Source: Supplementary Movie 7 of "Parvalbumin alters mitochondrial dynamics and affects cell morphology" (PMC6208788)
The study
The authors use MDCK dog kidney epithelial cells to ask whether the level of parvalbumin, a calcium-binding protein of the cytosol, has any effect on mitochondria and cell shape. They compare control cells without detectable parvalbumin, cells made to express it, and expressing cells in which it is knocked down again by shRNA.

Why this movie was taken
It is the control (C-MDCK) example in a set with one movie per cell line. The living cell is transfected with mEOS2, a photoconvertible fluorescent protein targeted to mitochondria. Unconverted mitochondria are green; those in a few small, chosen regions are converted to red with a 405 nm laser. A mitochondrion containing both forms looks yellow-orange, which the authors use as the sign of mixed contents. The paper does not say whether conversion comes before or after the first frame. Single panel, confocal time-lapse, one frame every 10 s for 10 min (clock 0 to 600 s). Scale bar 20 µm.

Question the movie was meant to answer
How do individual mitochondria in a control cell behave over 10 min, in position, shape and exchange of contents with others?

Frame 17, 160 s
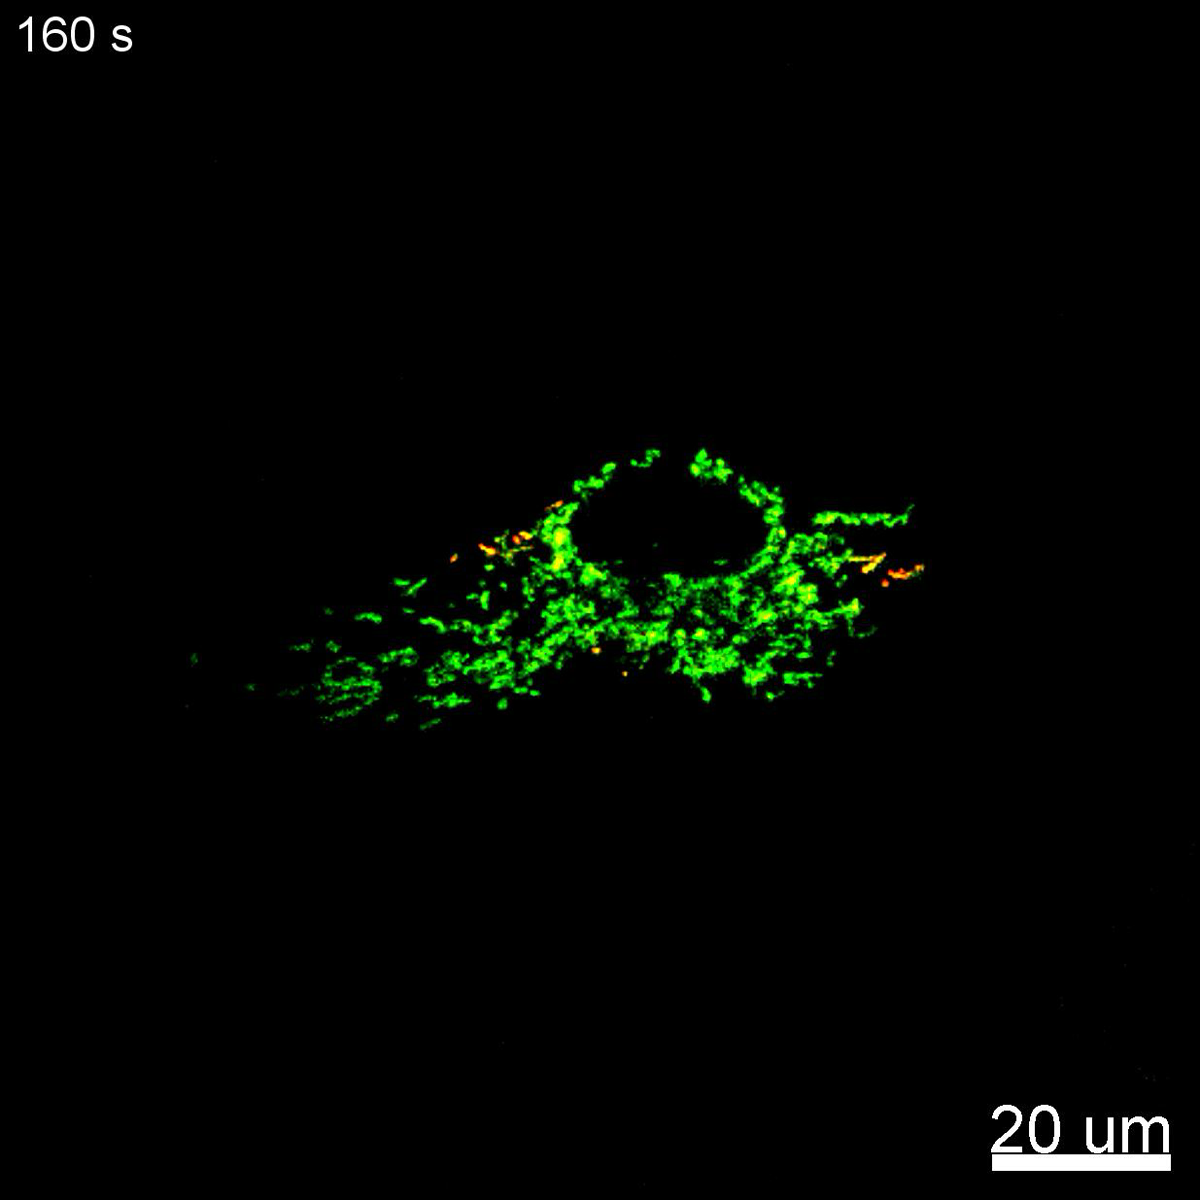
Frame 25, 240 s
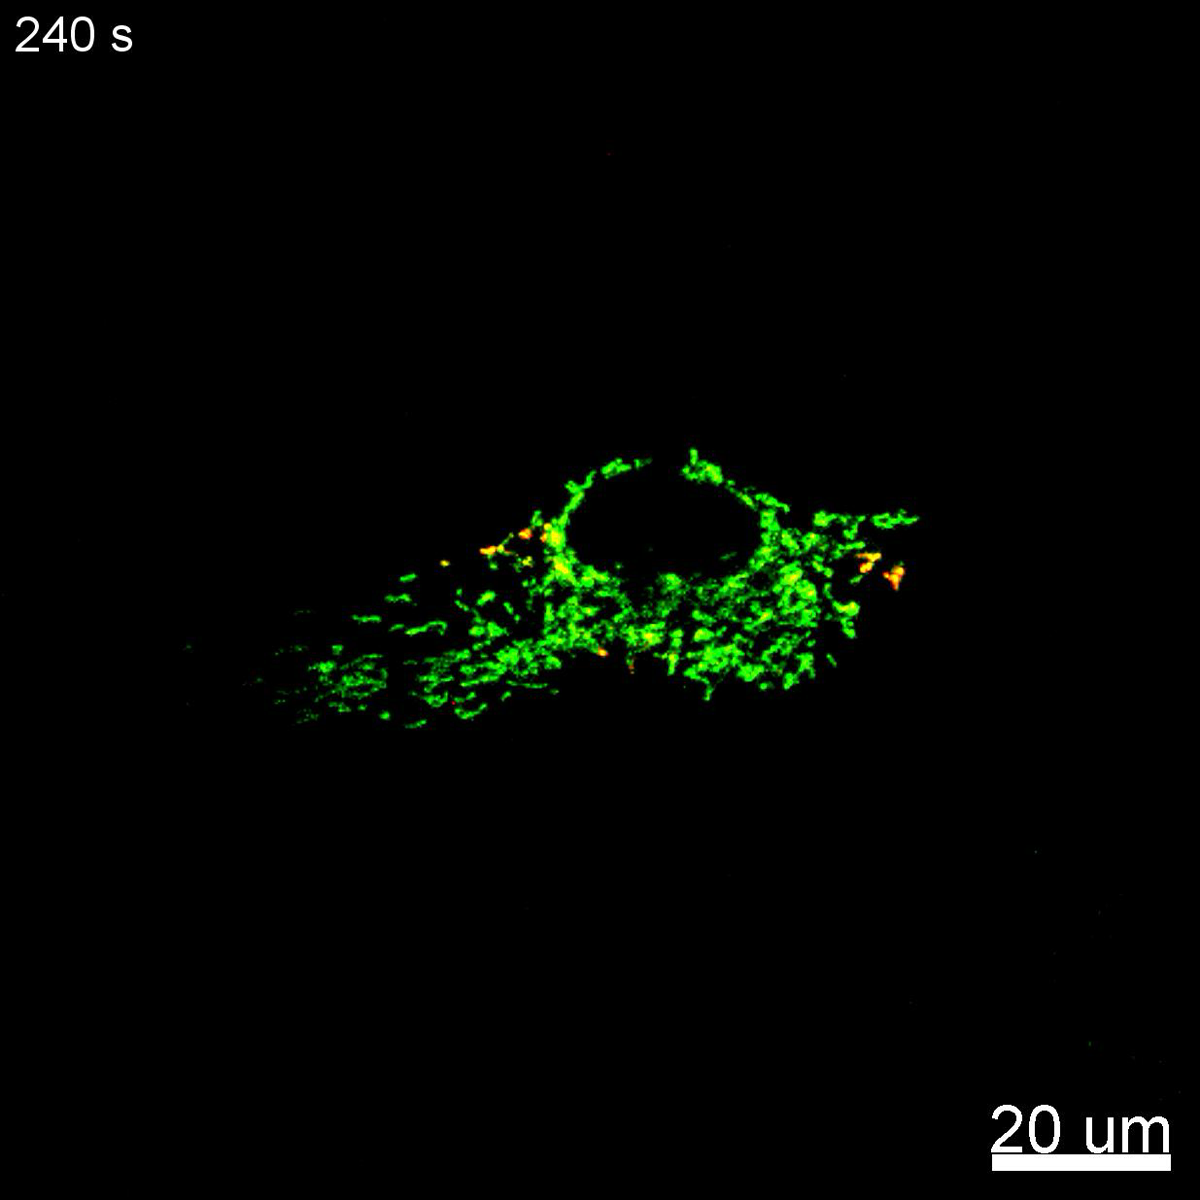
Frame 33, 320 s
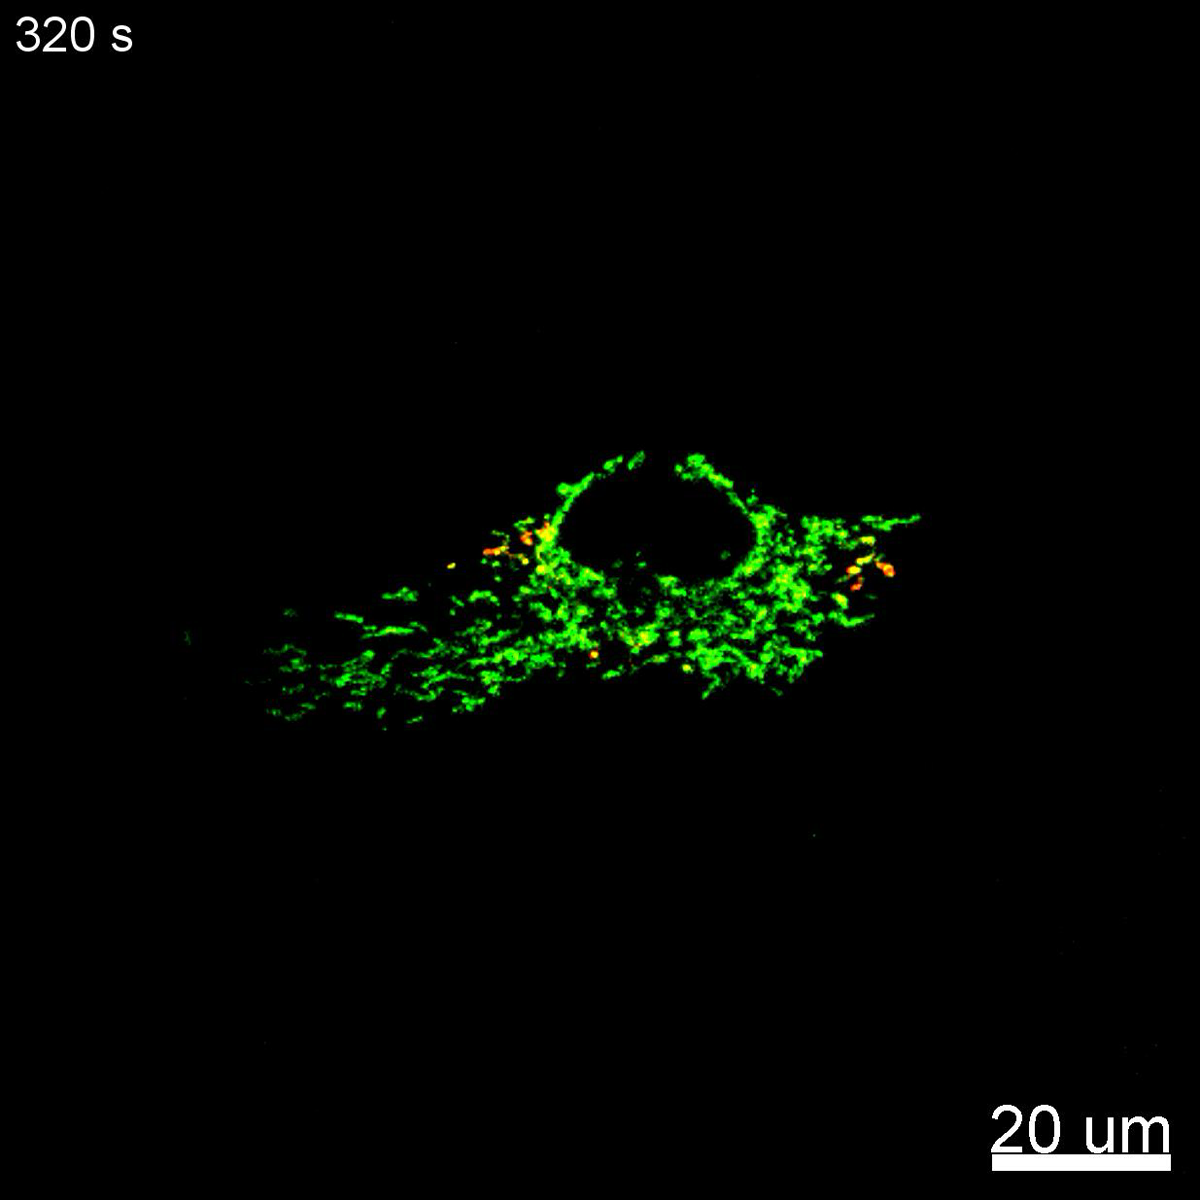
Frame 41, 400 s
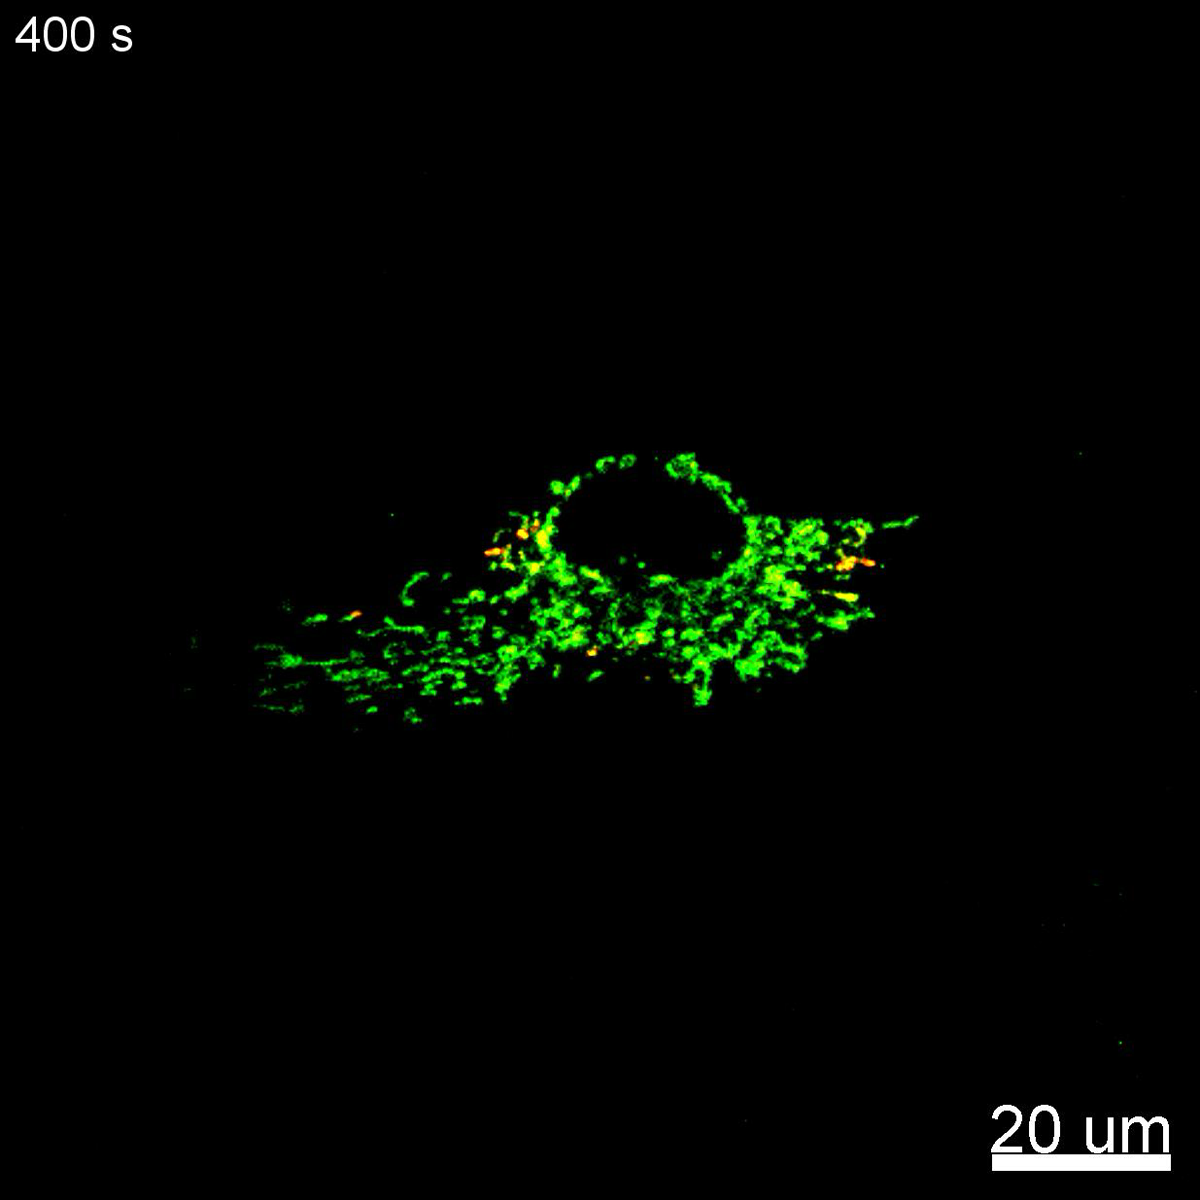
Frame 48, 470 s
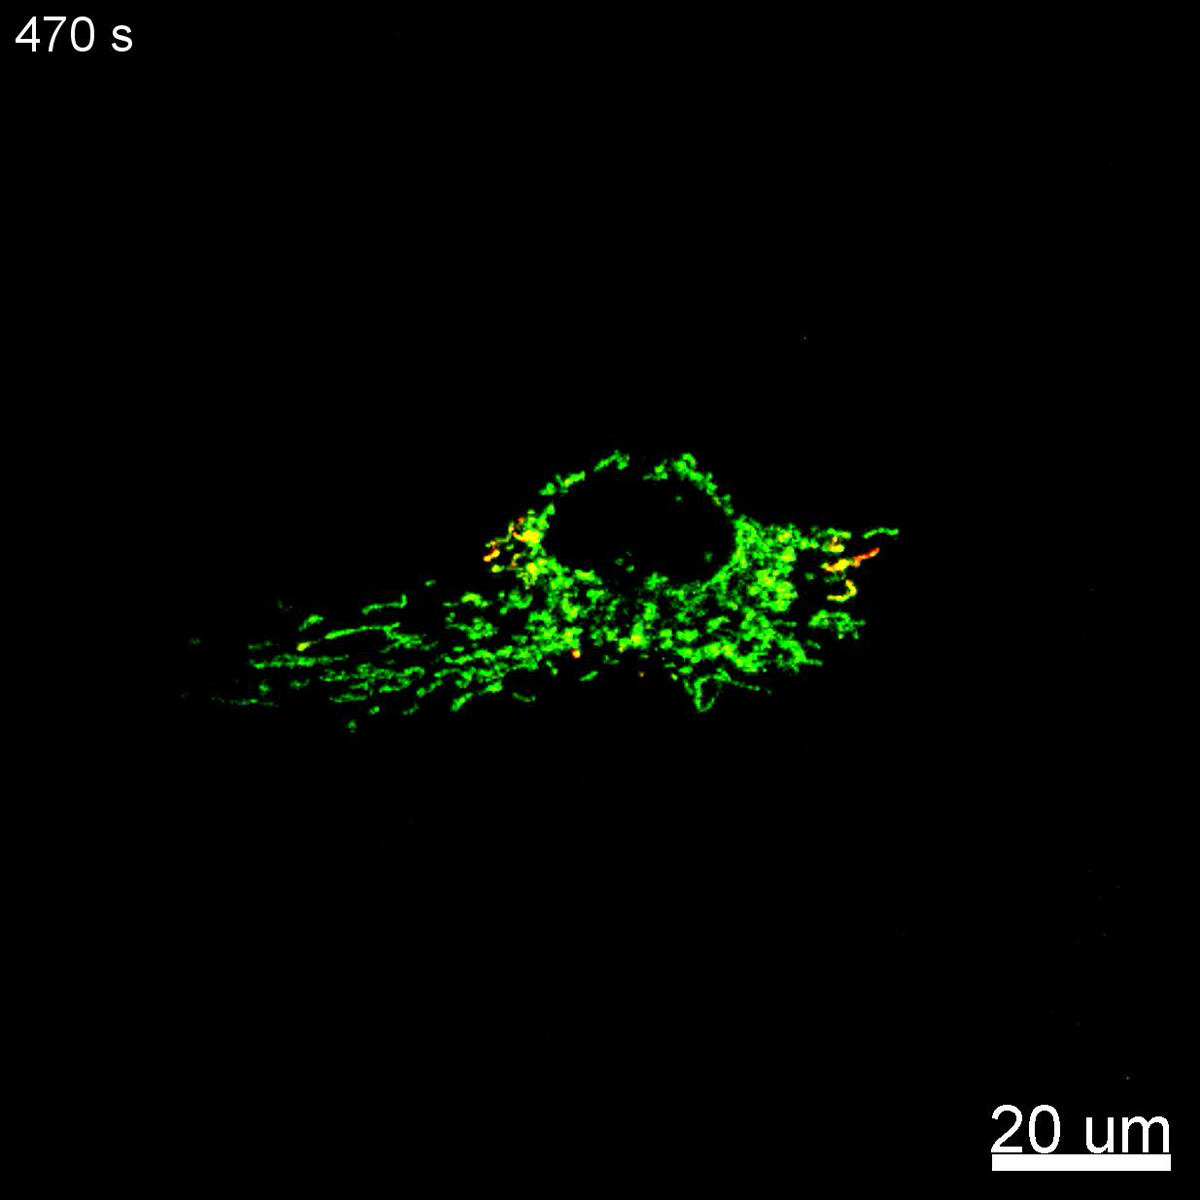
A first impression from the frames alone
The nucleus moves up to nearly stationary tagged mitochondria, which may bring about contact with the perinuclear row. After the traveller leaves, the outermost remaining tagged piece keeps almost the same position from about 320 to 530 s. Over the same time the nuclear edge moves roughly 2 µm toward it, so the gap shrinks from about 7-8 µm to about 5 µm (read by eye from the close-ups). Inner tagged pieces come up against the row, and the row carries more converted signal late in the movie. The notes treat this as mitochondria drawing closer. The frames fit the reverse just as well: nucleus and row advance onto anchored mitochondria. If so, nuclear displacement would be a way of creating fusion contacts without mitochondrial transport. That last step is inference.

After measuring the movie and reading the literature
Nucleus advances on still mitochondria; contact came first
In one kidney cell the nucleus and the cell body around it slid about 3-4 micrometres towards a marked mitochondrion that stayed nearly still, but marked protein had mostly reached the row beside the nucleus before most of that movement, so the movement is not shown to cause the contact.

The first reader saw the gap between tagged mitochondria and the nucleus close, and proposed that the nucleus does the moving. The causal step first: no bead reference, z-stack, perturbation or second moving cell exists to test it, and the timing test that could be run came out mostly against it.

On motion the reader is right, in 1 of 1 cell. The nuclear edge facing the extension advances 3.1 µm from about frame 17 to the end and 2.2 µm between frames 33 and 54. Rim correlation gives 3.8-4.6 µm over frames 5-59, while the outer tagged piece ends where it began. The gap falls from 7.8 to 5.9 µm. Rigid drift cannot explain this: nuclear rim and right body move about 4 µm, left periphery and extension about 1 µm. A faint neighbour shifts too, so 'lagging behind the nucleus' is shown and 'anchored to the dish' is not. Stillness is not general: the tagged dot below the nucleus travels left with the body, about 3.6 µm. The plain explanation is translocation of the whole cell body, a known part of crawling; this is inferred, as no membrane or cytoskeleton is labelled.

On contact, frame 1 precedes conversion and calibrates bleed-through. Corrected red in the row rises from 5 to about 46 by frames 21-26, when the edge has moved 1.5 µm, then stays at 40-49 over a further 2.7 µm and drops at the end. At frames 4-5 a converted tubule already reaches the row, and another tagged piece then slides to it by itself.

Some results point the other way. Signal and advance rise together in frames 4-21; the late slope is small but positive; the widest band keeps creeping up; increments correlate (r = 0.45). A plateau could also reflect a used-up supply of red protein. Overlap in depth may mimic mixing. A small contribution from nuclear advance therefore remains possible.

It repeats in 0 of 2 testable movies. The PV left rim has no net horizontal movement and tagged pieces approach it; in the knock-down cell the well-tracked regions shift under 0.5 µm horizontally and 1-2 µm vertically, together with the arm.

Fig. 5 shows this cell; passages read mention neither nuclear displacement nor correction for body motion. Fig. 6, with a similar assay, was not opened. Fusion of still with moving mitochondria is known in axons. What is new is one measured relative movement, without a demonstrated effect on fusion.

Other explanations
1. Tagged mitochondria move to a stationary nucleus: rejected for the outer piece (net about 0), true for at least one inner piece in frames 5-20. About 10% as the full story. 2. Stage drift or registration: a rigid shift cannot give 0 and 4 µm in the same frame. 5% as the full story; about 30% that it biases absolute values by 1-2 µm (ghost structure). 3. Row signal from spread through an existing connection and ordinary early fusion: favoured, about 55%, by inference. 4. Row signal from tagged pieces lying over or against the row: about 35%, not excluded; excess maps show discrete bright bodies, though the median excess also rises, 0 to 20-27. 5. General rise in red, from imaging or focus: whole-cell summed excess rises 375 to 521 between frames 4 and 61, but the region below the nucleus stays at 4-9 and the top rim falls, so at most a minor part of the row rise. 6. Nuclear shape change: width falls 20.7 to 17.9 µm and the right edge moves about 6 µm (noisier); adds to translation, does not replace it.

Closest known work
Nearest opened for the movement: PMC7463699, the standard cycle of protrusion, rear retraction and body translocation with the nucleus repositioned; same kind of movement, no mitochondrial contacts. Nearest opened for the contact idea: PMC4705540, stationary axonal mitochondria fuse with moving ones (27 of 35 events); same in that one partner is still, differs because the other is transported, not carried by a nucleus. PMC9626967 (passages): review of motility, fusion and perinuclear versus peripheral behaviour; no nucleus-driven contact in passages read. Abstract only: PMC9120458 (actin moves the nucleus, ER shields immobile fibres); PMC5679753 (mechanical force triggers fission, the opposite process). Left as new: only the measured relative motion of nucleus and tagged mitochondrion in one MDCK cell; the causal link is not shown. Eight searches of titles and abstracts returned no nuclear displacement as a source of fusion contacts, which cannot prove absence.

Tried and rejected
First nuclear tracker had a wrong seed and leaked through gaps in the row; its nuclear values were discarded for row-wise edge finding checked by overlay (a check stopped on an error). Whole-field red as evidence of mixing: rejected, since red bleeds from bright green in frame 1; calibrated instead. Correlation of row signal with displacement (r = 0.68) is not proof: a region below the nucleus gives 0.60 because both trend. Phase correlation of the faint neighbour failed (jumps to 10 µm); percentile positions are weak.

